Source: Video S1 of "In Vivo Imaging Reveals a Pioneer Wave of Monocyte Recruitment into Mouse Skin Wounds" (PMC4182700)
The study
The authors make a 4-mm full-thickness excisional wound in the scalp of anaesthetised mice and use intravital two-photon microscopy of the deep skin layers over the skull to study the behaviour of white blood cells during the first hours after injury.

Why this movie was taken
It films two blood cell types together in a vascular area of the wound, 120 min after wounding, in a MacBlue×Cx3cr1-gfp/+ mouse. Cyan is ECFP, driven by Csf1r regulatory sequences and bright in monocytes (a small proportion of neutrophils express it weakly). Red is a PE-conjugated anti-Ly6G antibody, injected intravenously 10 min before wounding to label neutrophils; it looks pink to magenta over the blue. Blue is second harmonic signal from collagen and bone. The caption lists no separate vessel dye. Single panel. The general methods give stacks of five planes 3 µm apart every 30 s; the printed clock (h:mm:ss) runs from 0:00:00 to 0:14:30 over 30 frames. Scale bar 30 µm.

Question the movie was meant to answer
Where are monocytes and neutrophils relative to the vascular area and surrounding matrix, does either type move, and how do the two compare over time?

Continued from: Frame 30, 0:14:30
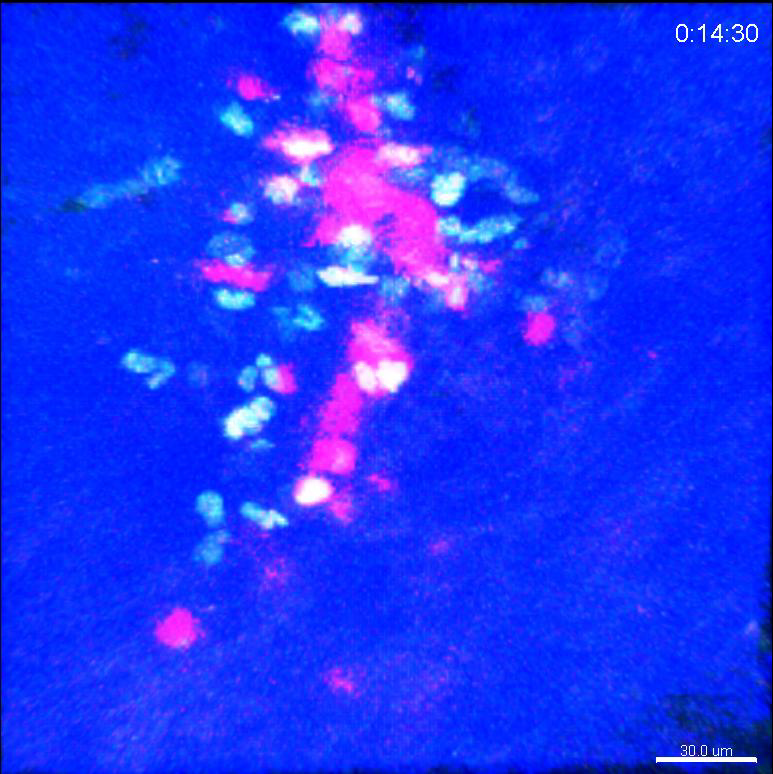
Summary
Injured skin normally activates nearby vessels, and blood leukocytes adhere, exit and crawl by front protrusion and rear retraction. Two hours after wounding, monocytes and neutrophils were already crowded together in one vascular mass, with only a few cells outside it (0:00:00). By 0:01:30 neutrophils beyond the mass were shifting at roughly 7–15 µm/min in different directions, while a lone monocyte stretched in place; it had retracted by 0:03:30. Between 0:03:30 and 0:04:30 a monocyte left the mass edge at a comparable speed. Neutrophils below the mass joined into a column at 0:05:30, which dispersed by 0:07:30 and linked up again by 0:14:30. By 0:09:30 monocytes were moving outward on both sides. At the end the axis was rich in Ly6G, with separate ECFP-bright cells along its flanks, and one neutrophil in the matrix had barely moved since 0:09:00. The lone monocyte had dimmed by 0:05:30, was met by another ECFP cell by 0:07:30, and had faded almost to background by 0:09:30, so cells leaving the imaged depth, or a slow focus shift, probably contribute to this apparent dispersal.

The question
The movie answers it partly. Monocytes and neutrophils share the vascular area from the first frame and both also occupy the surrounding matrix area. Both move: a monocyte has left the mass edge by 0:03:30 and several move outward by 0:09:30, while neutrophils crawl from the first minutes. Moving cells of both types show similar stop-and-go steps, although several monocytes mainly reshape, some neutrophils also stay put, and neither type shows a common target. Over time monocytes become more conspicuous on the flanks and neutrophils along the axis (0:09:30 to 0:14:30). Without a vessel marker, cells inside and outside cannot be separated; only selected cells were tracked, so no population speed can be given. Arrival order cannot be judged because both types were already present.

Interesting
1. Neutrophils line the axis while monocytes flank it by 0:14:30. Monocytes may exit more readily, or neutrophils may be retained in or along the vessel. Confidence is moderate for the pattern and low for the cause, since focus shift and fading ECFP could contribute. A dextran vessel dye with deeper stacks and tracking would test this.

2. Some moving bodies change label. The leading one below the mass went from mainly Ly6G (0:02:30) to the signal balance of an ordinary monocyte (by 0:09:30), and the isolated neutrophil beside the dark gap gained ECFP from 0:04:30 to 0:07:30. They could be a neutrophil and a monocyte travelling in contact or passing through focus, or neutrophils that express ECFP and lose surface antibody. Bright ECFP cells also carry some Ly6G-channel signal, probably spill, so mixed signal alone does not identify a neutrophil. Confidence is high for the change and low for the cause. Single-label controls, high-resolution stacks and flow cytometry of wound cells would separate these.

3. An elongated ECFP signal persists near the dark matrix gap (about 30 µm long at 0:06:30, faint streaks at 0:09:30, a shorter stationary streak by 0:12:60, met by a monocyte at 0:14:30). Monocytes may use a narrow channel, possibly a small vessel, or a stationary cell may lie there. Confidence is low. A vessel dye and photoconversion of these cells would distinguish them.

